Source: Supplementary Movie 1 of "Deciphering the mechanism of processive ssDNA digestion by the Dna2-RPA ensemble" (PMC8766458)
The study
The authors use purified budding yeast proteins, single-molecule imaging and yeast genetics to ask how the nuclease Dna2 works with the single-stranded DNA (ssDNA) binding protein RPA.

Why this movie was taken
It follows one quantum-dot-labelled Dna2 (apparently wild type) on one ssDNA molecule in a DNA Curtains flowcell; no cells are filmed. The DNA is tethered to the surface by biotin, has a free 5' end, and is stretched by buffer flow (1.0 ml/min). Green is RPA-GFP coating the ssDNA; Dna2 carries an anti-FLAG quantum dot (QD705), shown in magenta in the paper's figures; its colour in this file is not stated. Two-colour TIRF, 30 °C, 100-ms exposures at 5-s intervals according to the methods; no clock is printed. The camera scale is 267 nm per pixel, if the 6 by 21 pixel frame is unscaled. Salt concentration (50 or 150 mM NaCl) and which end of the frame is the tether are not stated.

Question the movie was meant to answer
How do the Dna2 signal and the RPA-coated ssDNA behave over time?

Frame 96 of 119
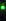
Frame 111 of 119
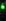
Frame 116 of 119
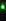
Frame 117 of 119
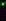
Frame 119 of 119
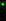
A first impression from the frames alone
A second jump, after about 500 s, loses more than half of the RPA at once. Seen: in one 5-s interval the spot moves about 0.7 µm inward, its former site goes dark, and summed RPA-GFP falls by about 60%; none of it returns by frame 119. The first jump kept its RPA. Inference: a compacted RPA-ssDNA focus was released whole, by one internal cut or by breakage under flow, with the remainder recoiling. If Dna2 cut it, the nuclease would be removing DNA in one large piece after long storage instead of in short steps from the end.

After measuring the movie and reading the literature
Bright DNA end vanishes, probably by strand breakage
In one of one filmed molecules the bright outer part of a protein-coated DNA strand disappears within a single 5-second step, taking about 60% of the green signal, which most likely means that the strand broke or the stretching flow stopped; the movie cannot show that the enzyme cut it.

What cannot be tested comes first. This is one event in one molecule in one movie, three frames before the file ends, in a crop six pixels wide. The uncropped field, later frames and movies with nuclease-dead or no Dna2 are not available. Cause is therefore inferred.

The event itself is real. Between frames 116 and 117 the bright outer focus on an RPA-coated ssDNA vanishes, and 60% of the green goes with it, about twelve times the usual frame-to-frame scatter. The remaining spot is 0.79 µm closer to the barrier. Light in the inner rows is almost unchanged, while outer light nearly disappears. Most magenta goes too, though whether some Dna2 stays on the stub is undecided because colour is stored coarsely.

The simplest reading is that this strand broke between a short stub and the focus. It explains the conserved inner light and the steadiness of the remnant, and breakage is a recognised limit of tethered ssDNA curtains (PMC3912175), although that paper mentions it for runs beyond two hours. I give it about 50%.

A stop or slowing of flow, about 33%, would also gather the molecule at the barrier. The paper's flow-off images look like that, and the Fig. 2c kymograph shows a one-frame blackout with recovery that I read as a brief flow stop. I first preferred this because a haze across the crop vanished at the same moment. A further test went against me: the haze moves with the spot throughout the movie and so is mostly its own. It says nothing about neighbouring molecules.

An internal cut by Dna2, about 6%, would give the same pixels as breakage. It is disfavoured because Dna2 needs a free end threaded through its tunnel (PMC4716839). A few nuclease-dead molecules in Fig. 1h also show long displacements. That the focus was compacted ssDNA is likewise untested.

The paper plots this molecule in Fig. 1c-d, but by my alignment the plot stops near frame 113, just before the loss, and I found no mention of it in the text read.

The observation stands. Release of a large piece from the molecule is plausible; that Dna2 made the cut is not shown. The wide field at frames 115-119 would settle breakage against stopped flow, and a rate of such losses with nuclease-dead Dna2 would settle the rest.

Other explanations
Flow stopped or slowed, so the molecule relaxed to the barrier and partly left the evanescent field: about 33%. For: a compact spot at the barrier end, as in the paper's flow-off images (Figs 2a, 5d, 7c); in Fig. 2c the extended signal goes dark for about one frame near the end, with a white barrier spot, then returns (my reading, the paper does not comment); the clip ends three frames later. Against: the haze test; conserved inner light would be a coincidence; the stub does not fluctuate; edge columns near the barrier do not brighten clearly; some recordings last about 1,230 s (Fig. 1e).
Internal cut by Dna2: about 6%. For: a nuclease is present and magenta was at the focus. Against: Dna2 needs a free end that threads a narrow tunnel (PMC4716839), and Fig. 1h shows a few nuclease-dead displacements near 1,300-1,600 nm among N = 43, so large shifts are not unique to active enzyme. It predicts the same pixels as breakage.
Detachment of a stuck or compacted mass: about 6%. That the focus is compacted ssDNA is inferred from brightness only.
Bleaching, drift, focus or file artefact: about 5%. Green is nearly flat before (5544 to 5606), the inner light does not dim, and frames 117-119 are not duplicates.

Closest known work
Nearest: PMC3912175 (opened, passages read): RPA-eGFP ssDNA curtains; reports that spontaneous breakage of tethered ssDNA limits long experiments. Same: platform, label and a breaking tether. Differs: mostly double-tethered, no Dna2, limit given for runs beyond 2 h. What is left as new is one unplotted event on a Dna2-bound molecule, with no established cause.
PMC4716839 (opened, passages): Dna2 structure; requires a free ssDNA end; argues against an internal cut; not imaging.
PMC8586334 (opened, passages): Dna2 and RPA in bulk and magnetic tweezers; no comparable loss found there.
PMC9971906 (opened, passages): DNA curtains of DNA2 resection; no comparable loss found there.
PMC10313831 (opened, passages): ssDNA curtains; passages returned held nothing on breakage.

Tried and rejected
My first report put stopped flow at 60% because a haze across all six columns vanished with the spot. I then asked whether the haze stays at fixed rows (neighbours) or follows the spot. It follows the spot: as the spot goes from row 9 to 8, 7 and 6, the edge columns peak with it, and the haze at +2 rows remains 0.18-0.33 and at +3 rows 0.11-0.16 of the core. Frame by frame, edge haze correlates with spot position (0.53) but negatively with core brightness (-0.43); the second value does not fit a simple optical halo, though saturation affects the core. The remnant's halo is smaller (0.14, 0.05). The haze therefore does not show a field-wide event.
Saturation, bleaching, drift and duplicated frames were checked as causes and rejected. Magenta on the stub as proof that Dna2 stays was rejected because of colour subsampling. A search for flow-stop controls gave nothing directly useful.

